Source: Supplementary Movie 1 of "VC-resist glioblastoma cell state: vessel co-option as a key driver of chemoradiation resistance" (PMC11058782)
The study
The authors follow patient-derived glioblastoma cells with a fluorescent reporter of Nestin, their marker for one tumour cell state, and test how radiation, the drug temozolomide and brain blood vessels affect that state and the cells' behaviour.

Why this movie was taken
It belongs to an ex vivo co-culture assay. Pieces of blood vessel isolated from mouse brain were left to attach to collagen-coated wells for 24 h, then human MGG4 glioblastoma cells were added on top. The cells carry dTomato under the Nestin promoter (red, brighter when the promoter is more active) and constitutive GFP; no green is evident in the supplied frames. The view is a single panel, transmitted light in grey with red fluorescence overlaid. The methods describe a 10X inverted microscope, 37 °C, an image every 10 min for 24 h; whether this 24-frame clip keeps that interval is not stated. No clock, scale bar or labels are visible.

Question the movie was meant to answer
How do tumour cells behave around isolated brain vessels, and does their Nestin reporter signal change or stay the same over time?

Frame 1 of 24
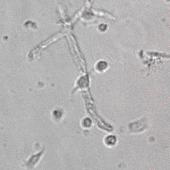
Glioblastoma cells are meeting a piece of mouse brain microvessel that no longer carries blood, so any influence must come through its surface or what its cells release. The fragment is branched and no wider than a tumour cell, as expected of capillaries. In the brain, such vessels are endothelial tubes wrapped by pericytes and a laminin-rich basement membrane, and glioblastoma cells use them as migration tracks and as a niche that can sustain stem-like states. The assay asks whether cells seek out and stay on this surface, and whether contact changes Nestin promoter activity, read through dTomato.

At the start, the population is mixed. Several cells beside the vessel are still round and refractile, so they are weakly attached or not yet spread. A few away from it are flattened or spindle-shaped, already gripping the collagen. One cell body sits on the main branch, drawn out along the vessel wall with a short process reaching onto the collagen; another lies at the upper branches. These are probably attached tumour cells, though a resident vascular cell cannot be excluded by shape alone. No cell shows clear dTomato signal, so Nestin promoter activity is low or below detection here; the constitutive GFP that could confirm identity is not visible.

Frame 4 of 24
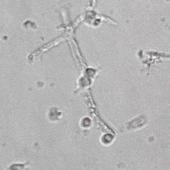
Glioblastoma cells are now gathering on the vessel. The round cell beside the main branch crosses about one cell diameter, mostly after frame 2, and docks against the vessel and the cell already there, showing a short protrusion. A smaller round cell reaches the upper branches. At the free end the meeting is mutual: the cell shifts by less than half its diameter while the tip straightens and swings down onto it. Because the arriving cells move in different directions while another round neighbour stays put, bulk flow is unlikely. Short-range capture by protrusions or attraction to vessel-released factors could explain it; in other work, brain endothelial cells attracted some glioma lines through a membrane but not others (PMC5341257). Cell–cell adhesion could too, since two arrivals meet cells already in place.

The vessel also shifts relative to fixed debris and its free end changes shape, so attached cells are probably pulling a loosely anchored fragment. Attraction is not universal: the spindle cell on collagen crawls away from the vessel.

The stationary round cell beside the lower vessel, less than half a cell diameter from its wall since frame 1, shows a faint dTomato signal, possibly weak Nestin promoter activity, but in one frame only.

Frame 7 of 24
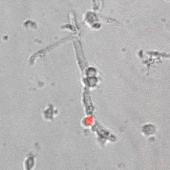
One glioblastoma cell is building up Nestin-reporter signal while the vessel is drawn against it. Its dTomato, faint before, rises in every frame, so the earlier hint was real. The cell barely moves; the lower vessel swings over and touches it by about frame 6. Brightening began while a gap was still visible, but that gap was under half a cell diameter, so a fine protrusion could already have bridged it. Touch, vessel-released factors, a programme begun earlier or reporter maturation could each explain the rise. Its neighbours on the vessel stay dark, so vessel contact alone has not been enough. The cell was already round, so rounding is not the cause, though a focus shift may add some brightness.

The cell at the free end spreads from a sphere onto the tip, which shortens and kinks, probably through its traction. The upper bridge fades in frame 7, but the walls of the whole fragment change contrast at the same time, so it has probably left focus rather than torn. The docked pair stays but rearranges. On collagen, one cell moves farther away, alternately rounding and elongating, while the spindle that had crawled off comes back into view, so cells there wander rather than simply flee the vessel.

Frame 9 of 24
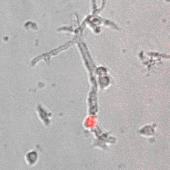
The Nestin-reporter cell stays seated at the bend of the vessel while its dTomato rises by roughly half in two frames and covers most of the cell body by frame 9. The gain persists after subtracting the redder background, so reporter is still accumulating, although coarse colour detail blurs where in the cell it lies. Faint tints in the docked pair and upper cluster match that background and do not count as activation.

The docked pair shifts outward by about one cell diameter, and the trunk bends the same way by less. The lower cell separates from the wall while the upper one stays close, so the pair is probably pulling the vessel through a narrowing contact. In other work, paired glioblastoma cells bent vessels in brain slices (PMC4102477). Passive relaxation of the fragment or contraction of its own pericytes could also contribute. The tip cell extends a thin sheet onto collagen, using both surfaces. Off the vessel, cells repeatedly elongate and round up with little net approach, so motility does not require contact.

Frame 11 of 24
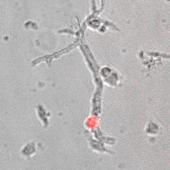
The docked glioblastoma pair is still pulling the vessel sideways. The trunk bows further toward the two cells in both frames, and the upper branch point shifts slightly the same way, while the reporter cell hardly moves. The lower cell swings to the outer side and, by frame 11, has a small protrusion pointing away from the wall. It probably grips collagen there while the upper cell keeps the link to the vessel, although that contact is not resolved. The flat border between them suggests tight cell–cell adhesion, not division, since they arrived separately.

The tip cell draws its sheet in and becomes a spindle with a thin process, and the adjoining vessel segment swings with it, as expected if the two are attached.

The reporter cell's dTomato stays strong when the background red drops in frame 10, so its signal is real and now changes little. The docked pair's tint disappears then, confirming it was background. Off the vessel, two cells reshape and move without approaching it.

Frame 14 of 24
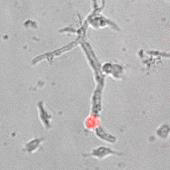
Vessel attachment is proving reversible: the glioblastoma cell at the free end lets go and moves onto collagen. It still lies against the tip in frame 12, a gap opens in frame 13, and by frame 14 it is a separate spindle with a process at each end. Its grip on collagen probably came to exceed its grip on the vessel. The freed tip shows no clear recoil, so little tension was stored there by then. This cell showed no clear dTomato during or after contact, so docking there neither held it nor detectably raised Nestin promoter activity.

The docked pair behaves differently. The outer cell swings round until the pair stands out from the wall, the inner cell staying close, while the trunk scarcely bows further. The cells therefore rearrange here with little added bending, whether because they pull less or because the vessel resists more.

The reporter cell keeps its place and strong signal, and some of that signal now reaches over the vessel bend, as if the cell were beginning to spread along the wall. Off the vessel, one rounded cell becomes bipolar and another moves farther away, again showing no general attraction.

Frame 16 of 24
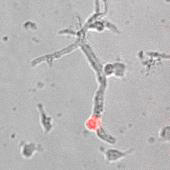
The glioblastoma cell that left the vessel is now migrating on collagen. Its two-ended spindle becomes polarised: one process shrinks to a trailing knob by frame 15, the opposite process stays extended, and by frame 16 the body has advanced about one cell length. This fits a protrude-and-retract cycle, probably actomyosin pulling in the rear once one front wins. It passes just beyond the vessel tip without reattaching or showing dTomato, so closeness alone does not recapture it.

The cells at the upper branches slim from a bulky mass into a thinner, drawn-out shape while staying at the vessel, and the branch beside them shifts toward the trunk more than fixed debris does. They are probably pulling on it as they rearrange, though a focus change may exaggerate the thinning. The docked pair remains joined as the trunk bows slightly further.

The reporter cell holds its position and stays strongly dTomato-positive. Its brightest part is at the display ceiling, so a further rise would not show, and a long-lived reporter could hide falling promoter activity; lasting signal therefore does not prove a stable promoter state.

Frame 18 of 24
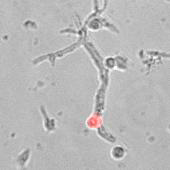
The glioblastoma cell that left the vessel tip stops migrating and rounds up. It loses both processes by frame 17 and stays a compact, refractile sphere through frame 18, hardly moving and still apart from the tip. Losing adhesion or resting between crawling cycles could explain this. Mitotic rounding is also possible, but no division is visible. No dTomato appears, supporting the earlier view that rounding alone does not brighten the reporter.

At the upper branches the larger cell also rounds by frame 18 but keeps its place, so its earlier thinning was reversible. The smaller cell that docked beside it is no longer separately visible, probably overlapped by it.

The docked pair shifts toward the upper branches by about half a cell diameter while the trunk bows only slightly further toward it. The vessel wall now juts out beneath the inner cell, probably tented by a still unresolved adhesion. The outer cell becomes lobed and points away, as if gripping collagen. The pair thus still deforms the vessel, but locally more than along its length.

The reporter cell stays strongly positive despite lower background red, while its vessel-associated neighbours remain dark.

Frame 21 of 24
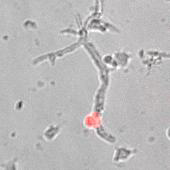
The glioblastoma cell that rounded up beyond the vessel tip is spreading again. In frame 19 it becomes two similar lobes, almost pinched apart, but frame 20 shows one oval outline and frame 21 a single angular cell with short processes. Rounding followed by a two-lobed shape is what a division furrow that then regressed would give, but large contractile blebs followed by re-adhesion would look the same without a nuclear label. Two separate daughters never appear.

The inner cell of the docked pair shows a similar change, resolving into two dark bodies by frame 20 that remain, unequal, in frame 21. Division, blebbing or fragmentation are all possible. Its outer partner flattens into a broad sheet, probably on collagen, while the trunk hardly moves, so their pull now bends the vessel little. At the upper branches a small dark body stands out again beside the larger cell; it may be the smaller neighbour that docked earlier coming back into view, or a new lobe.

The reporter cell stays strongly dTomato-positive. One round body sits beside the wall, while paler signal lies over the vessel bend, giving a bilobed outline. Because only one rounded body is visible in transmitted light, the cell is probably spreading onto the vessel rather than dividing. The other reshaping cells remain dark, so changing shape alone does not bring up the reporter.

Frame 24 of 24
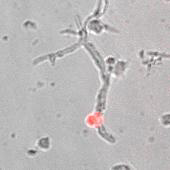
The Nestin-reporter cell ends the movie still seated on the vessel and strongly dTomato-positive. It keeps one rounded body beside the wall with paler signal over the bend, consistent with lasting spread onto the vessel, and moves only slightly as the lower trunk shifts a little toward the docked pair. No other cell clearly switches on; the outer partner's late tint comes with a redder background. One cell thus gained and kept reporter signal beside the vessel while other docked cells stayed dark, so contact alone does not predict the state, and one cell cannot show that the vessel caused it.

The inner docked cell looks like one oval in frame 22, then two unequal bodies by frame 24. This fits blebbing or fragmentation better than equal division, though neither is settled. The upper cells gather into one rounded outline in place.

The cell that left the tip elongates and crawls farther off, nearly leaving view. Another collagen cell rounds up while moving toward a newly arrived dark body, possibly loose debris it has tethered. Attachment is therefore selective and reversible.

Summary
Glioblastoma cells divide their adhesion between two surfaces, vessel wall and collagen, and the balance probably decides whether they stay, pull or leave. Times are frame numbers because the clip's interval is not stated (24 frames span about 4 h at 10 min each, longer if frames were skipped).

Cells near the vessel dock by frame 4, one beside a cell already there. The pair then works its way outward and the trunk bows toward it, fastest in frames 7–11 and slowly to frame 18, by about one cell diameter in all. This fits traction on a loosely anchored fragment. The tip cell spreads onto vessel and collagen, detaches in frames 12–14, crawls off, rounds up by frame 17, respreads and has nearly left view by frame 24. Cells on collagen reshape and wander without general approach.

One round cell, dark at the start, shows faint Nestin-driven dTomato by frame 4 and strong signal by frame 7. It lies under half a cell diameter from the wall throughout; the vessel swings against it by about frame 6. It stays there, bright, to the end, and its signal comes to lie partly over the vessel bend, as if it spreads onto the wall.

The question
Partly answered. Around the vessel, tumour cells behave in mixed ways: some dock and remain (frames 4–24), one docks and leaves (frames 12–14), and others never approach. The Nestin reporter changes clearly in one cell, rising from undetectable (frame 1) to strong (frame 7) and by roughly half again by frame 9, then persisting to frame 24. From about frame 8 part of the signal sits at the display ceiling, so later rises are partly hidden. Other docked cells stay dark, so contact is not sufficient. Whether touch was needed is unresolved, because the gap seen when brightening began was small enough for a fine protrusion. In the paper's brain-slice movie a cell comes within touching range of a vessel by about frame 45 and its reporter climbs only from about frame 61, again linking the switch to closeness in one cell. One positive cell here, no vessel-free control and a possibly long-lived reporter prevent a causal or population-level conclusion.

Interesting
First, the reporter cell brightens around the time the vessel reaches it, with the first faint signal slightly before visible contact. It may touch through a fine process, sense vessel-released factors, or have been switching state already. The cause is unknown. Vessel-conditioned medium, vessel-free wells and a destabilised reporter, tracked in many cells with a membrane label, would separate these.

Second, the docked pair probably drags the vessel. Paired glioblastoma cells have been seen bending vessels in mouse brain slices, and isolated brain pericytes contract by themselves (PMC4102477), so tumour traction, pericyte contraction and passive relaxation all remain possible. I am moderately sure of traction. Traction-force imaging, myosin inhibition with blebbistatin, integrin blockade and vessels without tumour cells would test it.

Third, the inner docked cell becomes two unequal bodies (frames 20–24), and the departed tip cell, after rounding, nearly pinches into two similar lobes in frame 19 but then respreads as one. The tip cell could be blebbing or reversing a division furrow; blebbing or fragmentation during death fits the inner one, with division not excluded. My confidence is low. A nuclear label with a caspase-3/7 dye, at higher magnification, would distinguish them.

